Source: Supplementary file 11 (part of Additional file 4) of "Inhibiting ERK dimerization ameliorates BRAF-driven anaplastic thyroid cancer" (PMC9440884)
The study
The authors test DEL-22379, described earlier as an inhibitor of ERK dimerization, on four human anaplastic thyroid carcinoma cell lines, two with BRAF mutations (8505c, OCUT2) and two with RAS mutations (CAL62, HTH83). The MEK inhibitor U0126 is used for comparison.

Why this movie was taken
It belongs to the scratch wound-healing assays, with one example video per line and condition (DMSO vehicle, DEL-22379 at 1 or 2.5 µM, U0126 at 10 µM). The file has no label; from file order it is probably 8505c with DEL-22379, perhaps 1 µM, but line and treatment are unsure. A confluent layer was treated with mitomycin C for 2 h to halt proliferation, scratched, washed, and filmed in 10% serum. Single panel, transmitted light, no fluorescent marker. 49 frames; the paper gives 20–24 h of recording, but the frame interval and scale are not stated.

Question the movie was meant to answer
Do the cells move into the cell-free gap under this condition, and how far?

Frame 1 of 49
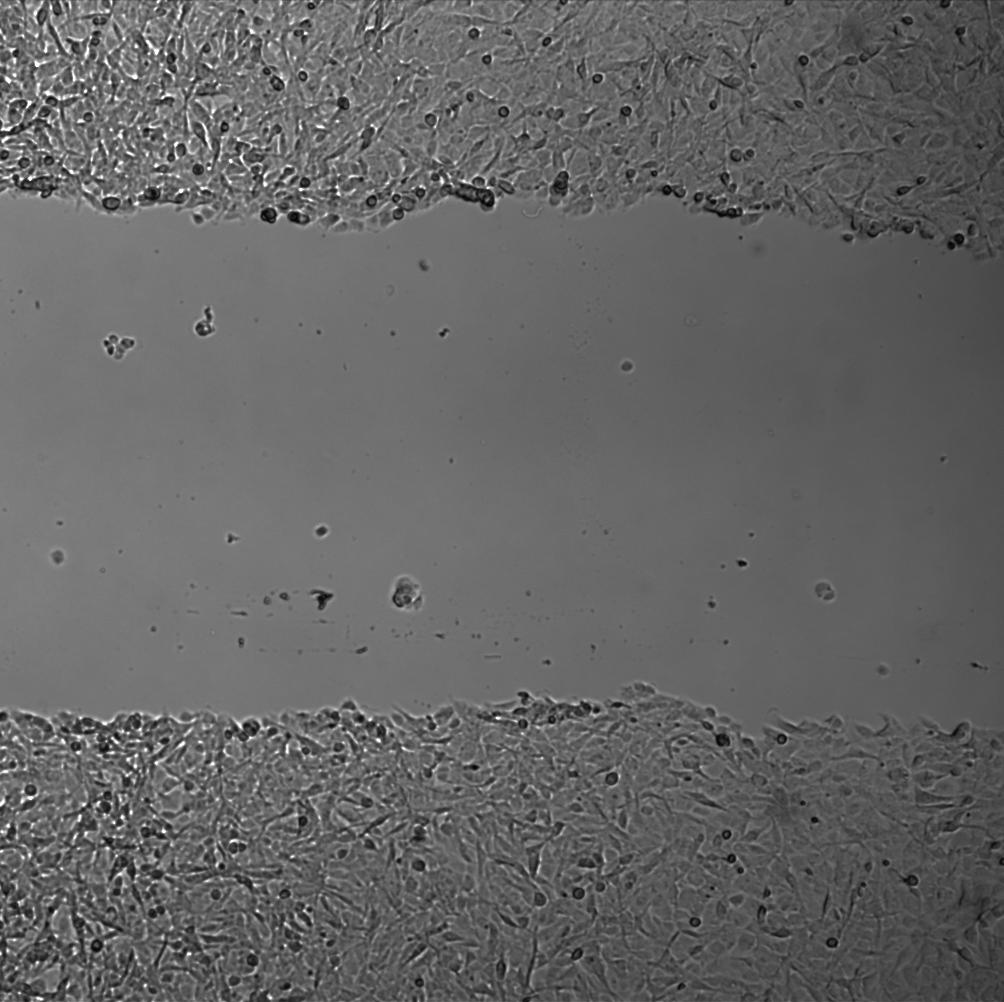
The system is a crowded sheet of human anaplastic thyroid carcinoma cells, probably BRAF-mutant 8505c, that has just lost a strip of its neighbours. The cells are mostly spindle-shaped and overlap in varied directions, the loosely joined, mesenchymal-like habit expected of this dedifferentiated cancer. In such cells, a free edge normally releases contact restraint: Rac and Arp2/3-driven actin pushes out lamellipodia, integrins grip the substrate, and myosin pulls the rear forward. ERK signalling, kept high by mutant BRAF or RAS, can support this by promoting adhesion turnover and motility genes. DEL-22379, if it is present here, is reported to block ERK dimerization, so the test is whether migration survives. Because mitomycin C should stop division, gap closure would mainly report movement and spreading.

At present the cells have barely responded. Both margins are fairly straight, and the gap between them is essentially empty apart from a few rounded cells, clumps and scrape remnants. Dark, rounded or rolled-up cells line the cut, probably injured or detached by the scratch, and few edge cells extend clear protrusions. Rounded cells scattered over the sheet may be loosely attached, dying or mitotic; a still image cannot distinguish these.

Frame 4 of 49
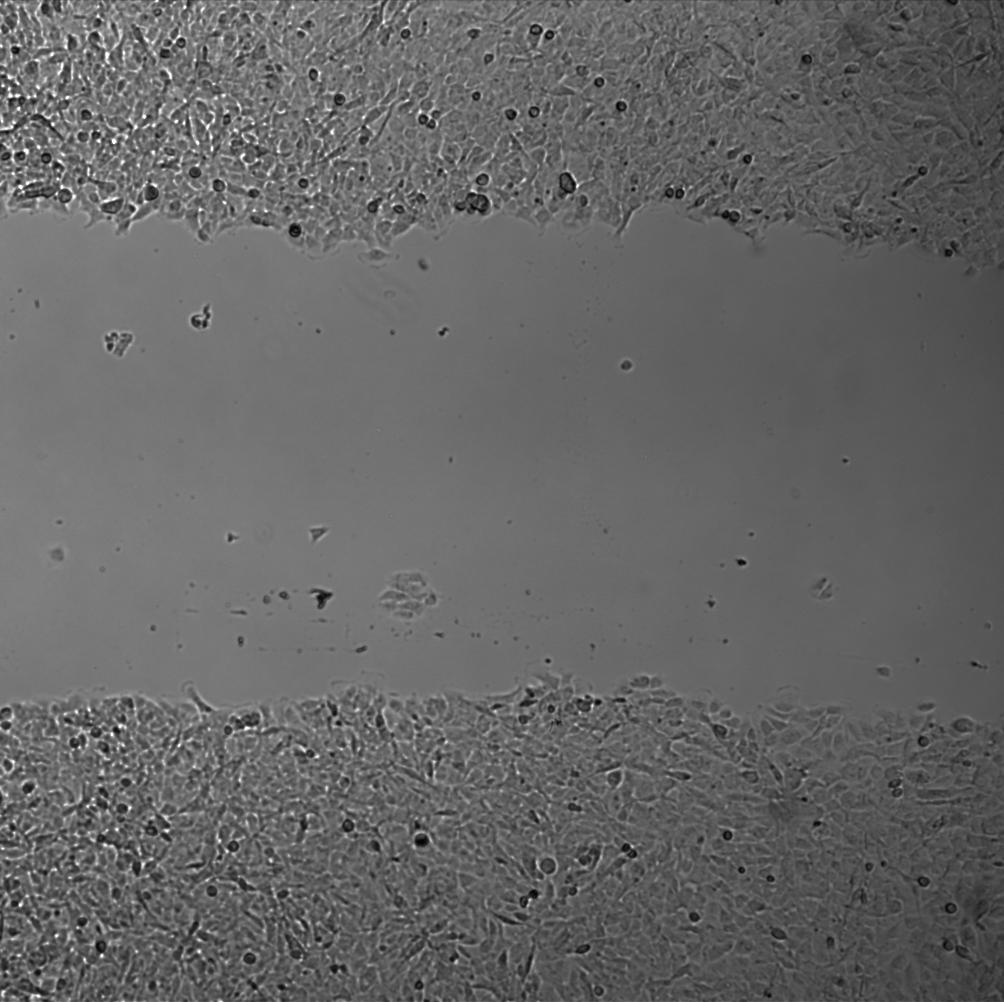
The cells have left the quiet phase after scratching and begun spreading onto the bare substrate. Along both margins, edge cells push out thin, fan-like lamellipodia and a few pointed processes, and the fronts advance modestly while staying attached to the sheet. This is probably Rac/Arp2/3-driven protrusion held by new integrin adhesions, so whatever treatment is present has not abolished early motility.

Much of the dark, rolled rim has flattened, so many of those cells were probably retracted rather than lost, as I had suggested. Stranded cells also recover: the clump near the lower margin opens into a flat rosette, and a lone rounded cell becomes angular. Spreading therefore needs no push from the sheet. Behind the edge, many spindle cells become broader and more polygonal, probably as they re-spread after washing and serum addition.

One round cell in the upper sheet becomes an adjoining pair, consistent with a division already committed before mitomycin C acted.

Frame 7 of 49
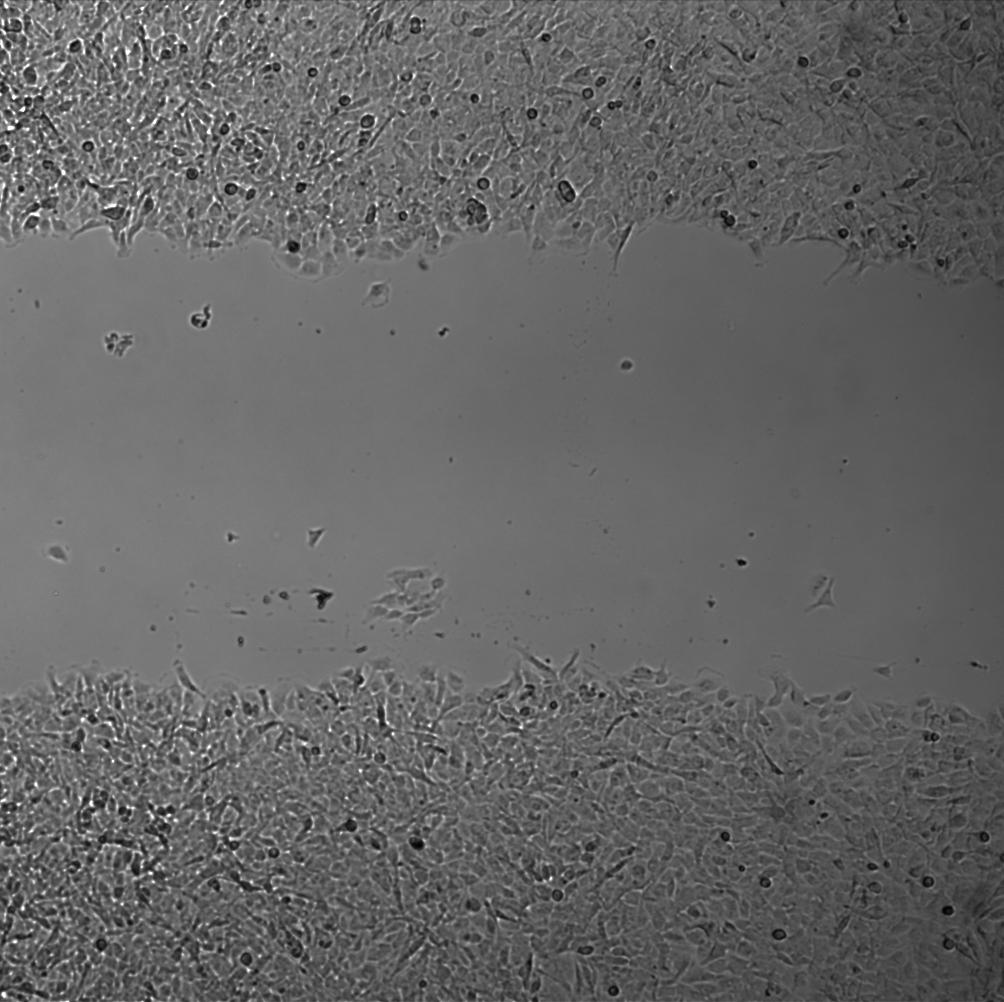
The cells have moved from spreading into real migration, and their cohesion is loose enough for one to leave the sheet. At the upper margin, an edge cell crawls out behind a broad lamellipodium, stretches a thin tail back to its neighbours, then frees it and sits alone in the gap. Rear release like this probably combines myosin contraction with loss of rear adhesions and weak cell-cell junctions. Next to it, a group of flat cells advances together behind a shared lamella, so collective and single-cell movement coexist.

Both fronts advance modestly, and along the lower one many cells now elongate toward the gap, suggesting that they are polarizing. The stranded rosette expands and opens at its centre as its cells pull apart, consistent with outward crawling and contact repulsion. Another isolated cell grows long pointed processes. The two clumps nearer the upper margin barely change and may be dead or poorly attached. Protrusion and rear release therefore both work under this condition, though speed needs the vehicle control.

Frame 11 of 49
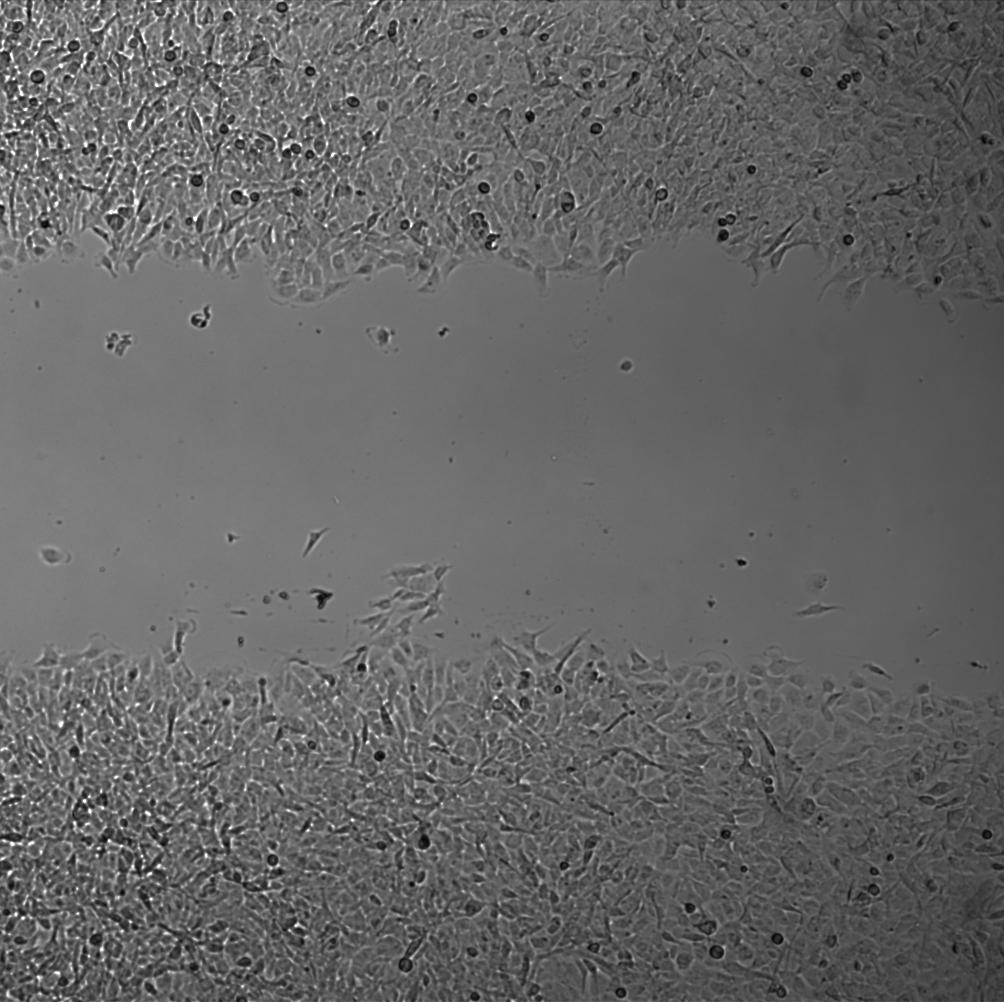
The cells are keeping up a steady two-sided invasion, and the sheet is beginning to absorb its stragglers. The flat group at the upper margin moves forward as one lobe behind its shared lamella, and the rows just behind both edges now shift toward the gap as well, more slowly than the front, so motility involves more than the first row. The escaped cell goes on into the gap faster than the lobe, retracting to a spindle, then a pointed form, then spreading again. These shape changes suggest cycles of Rac-driven protrusion and contraction that need no neighbours.

The stranded rosette elongates into aligned spindles and links with the advancing lower front. Contact repulsion therefore does not keep these cells apart for long, so my earlier emphasis on it was too strong.

On the lobe, a round cell becomes a doublet and then flattens into the group, consistent with another division escaping mitomycin C. At least three more round cells in the upper sheet and at its edge split in the same way, so arrest is clearly incomplete, though so few new cells should add little to closure. The two inert clumps stay put, and most of the gap remains open.

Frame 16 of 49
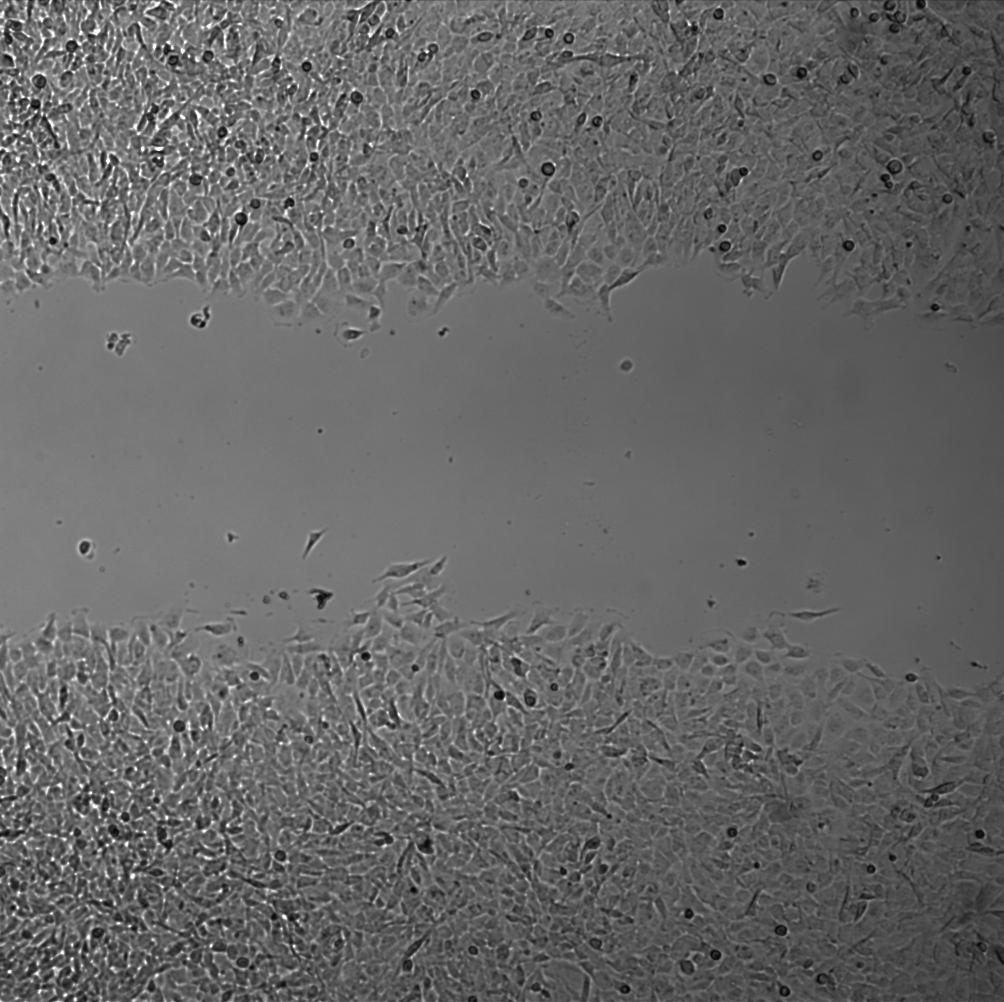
The cells now close the gap mainly as two connected fronts, and the sheet outpaces its pioneers. Both margins advance, narrowing the gap by roughly a tenth. Cells fill the notches between protruding neighbours, so much of the upper edge becomes smoother. Behind the lobe, many cells lie elongated toward the gap, supporting the idea that rear rows also move, though passive stretching by leaders could contribute.

The escaped cell loses its lead: it keeps reshaping but slides sideways along the front, so the lobe nearly catches it. Leaving the sheet thus brings motility without lasting direction, whereas crowding behind and free space ahead probably keep sheet cells on course. The rosette's tip likewise barely advances while the lower front fills in around its base.

A solitary flat cell near the lower front crawls parallel to the margin, then rounds up, from contraction, mitotic entry or injury. Nearby, a slender spindle stays fixed in place and shape, so not every stranded cell is motile.

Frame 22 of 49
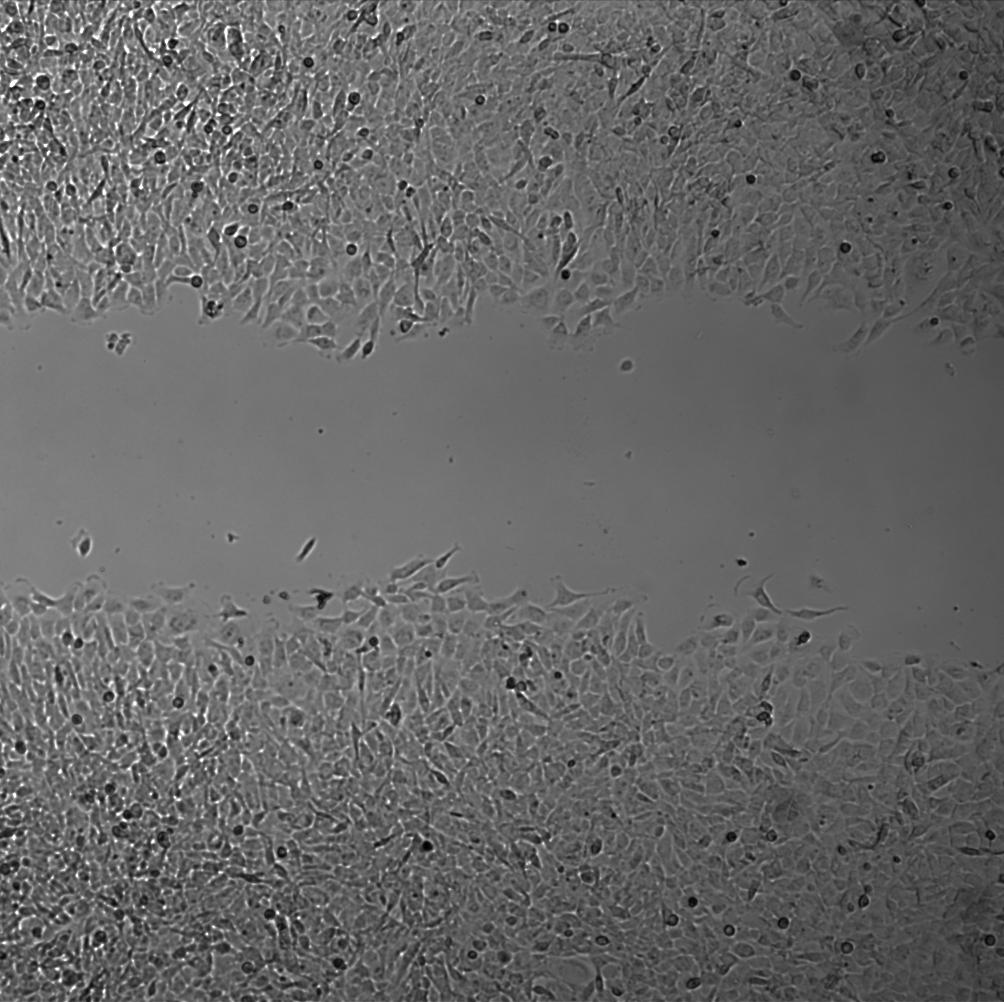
The two fronts keep advancing as connected sheets at about the same pace as each other, narrowing the gap by roughly another 15%. Cells behind the edge are now more clearly elongated toward the opening and shift toward it, though more slowly the farther back they lie, so rear rows follow rather than push ahead. The lower front gains most beside the lone rounded cell and around a second stranded spindle, and fills the notch at the base of the former rosette, but gains less at the far end.

The sheet also takes in what lies ahead. The lobe has caught the escaped cell, which is no longer separate. An upper edge cell touches one inert clump and draws it back toward the sheet by about half a cell length, direct evidence that edge cells pull, probably through myosin. The rosette's tip barely advances while neighbours fill in beside it.

A lone rounded cell ahead of the lower front re-extends as a single pointed cell, so its rounding was reversible contraction rather than division or death. The slender spindle that had stayed fixed shortens to a rod. Near the second spindle, which also stays in place, an edge cell spreads a curved lamella, probably actin-driven. Round cells in the upper sheet still occasionally split in two. Protrusion persists, but partial inhibition remains possible without the control.

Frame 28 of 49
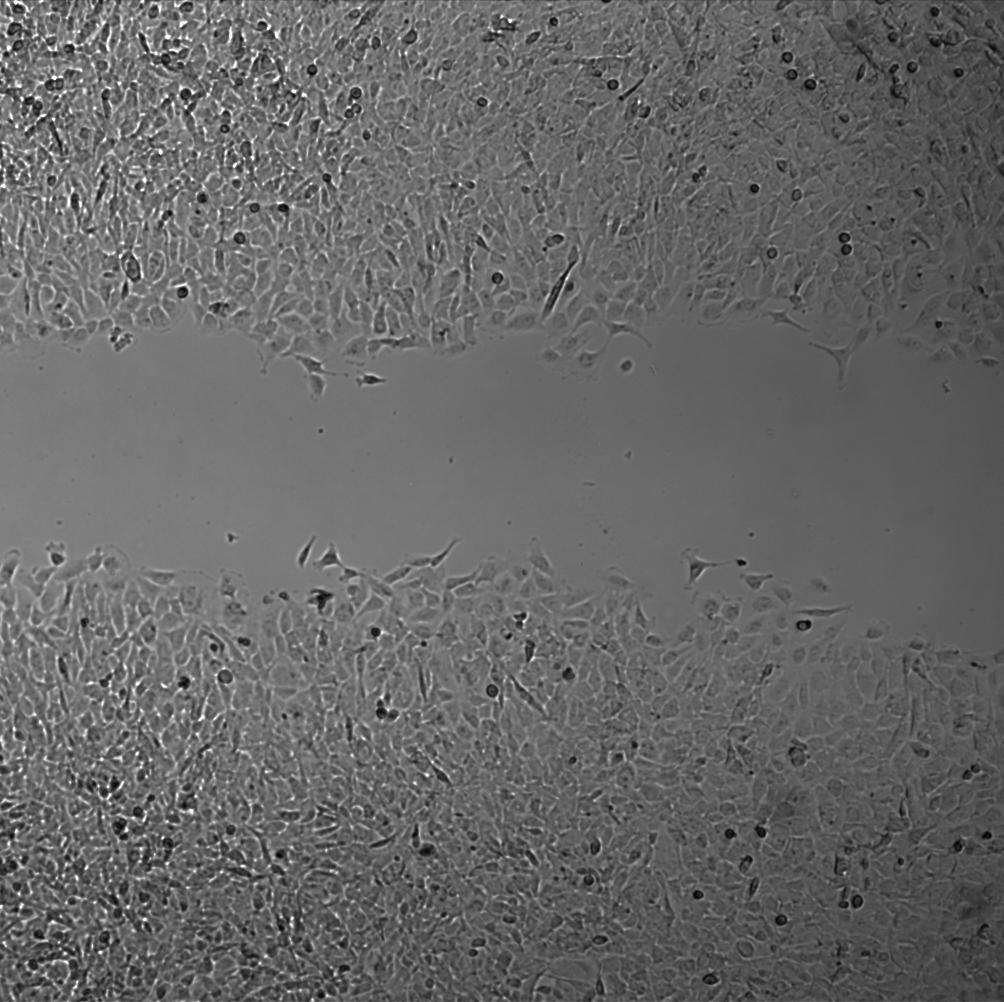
The two sheets keep closing, a little more slowly than before, taking up roughly another 15% of the remaining gap. The lower front gains most where the lone cells lay, while the rosette's tip again hardly moves. Cells behind both edges stay elongated toward the opening, and movement now reaches deeper: rows three or four cells back travel at about three quarters of the edge speed and those behind them at about half. Followers are thus being recruited progressively, probably as free space and pull are passed back from cell to cell.

The edges also keep trading cells with the gap. At the tip of the upper lobe, dark, compact leaders push out, and one separates ahead as a spiky cell with fine processes, probably because pull at its front again exceeds weak junctions behind. On the same margin, another edge cell stretches into a three-armed shape. Opposite, the lone pointed cell rounds up briefly, re-spreads undivided and meets the advancing front, repeating its reversible contraction. An edge cell crawls out beside the stationary rod, which tapers again, and the front also fills in around the second spindle.

Adhesion turnover and contractility thus probably remain working, though partial slowing still cannot be judged without DMSO.

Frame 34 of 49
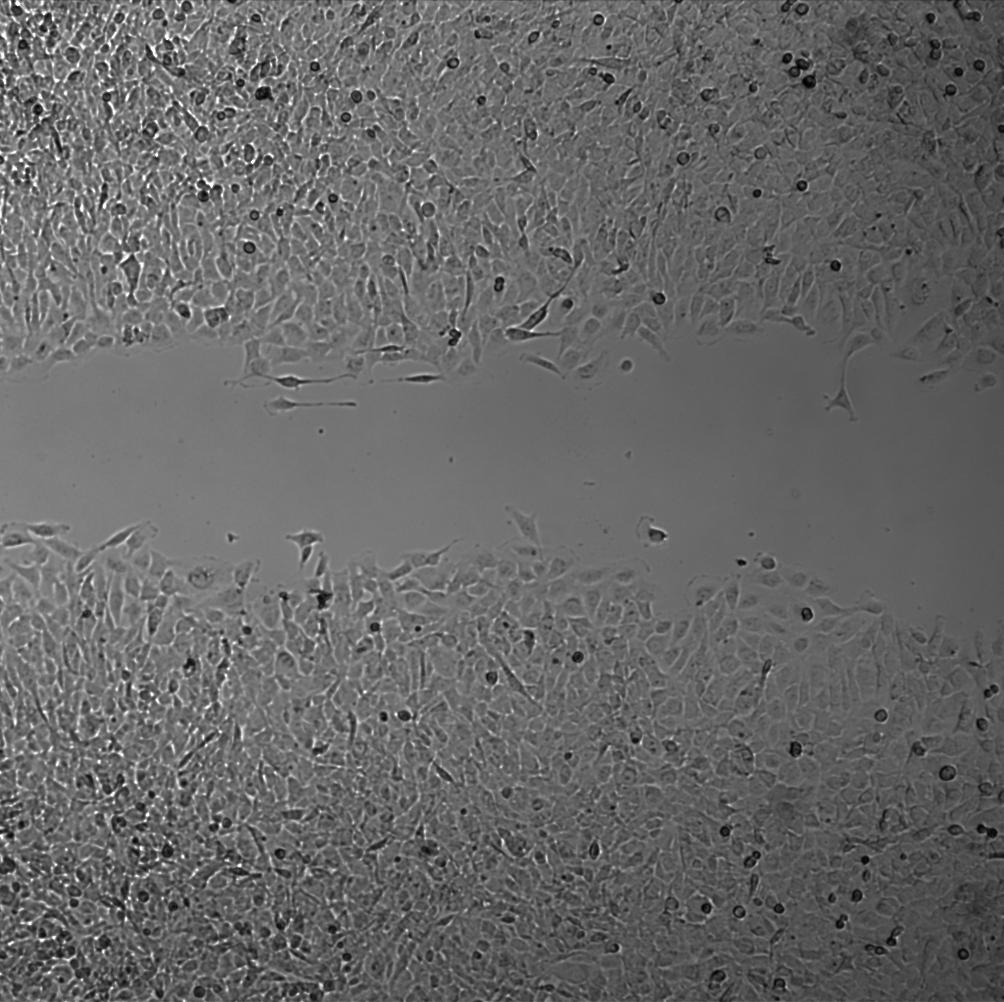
The sheets keep closing the wound, narrowing the gap by roughly another 15%, and the end of the lower front that had lagged now moves up behind spindle-shaped leaders. The rosette's tip still hardly moves, while the upper sheet takes in an inert clump.

Leaving the sheet again frees cells without steering them. Near the upper lobe, one cell detaches and becomes a long-tailed spindle; the spiky cell also stretches, and both slide along the margin, probably because they lack crowding behind. Two others do head across the gap: the three-armed cell crawls out on a long tether, and a spiky cell from the lower front elongates, then snaps in its tail and becomes compact behind a curved lamella. Such rear release probably needs myosin contraction and adhesion disassembly, so both still work.

Inside the lower sheet, a persistently round cell breaks into blebs, consistent with apoptosis, perhaps from mitomycin damage. This isolated loss does not interrupt the advance.

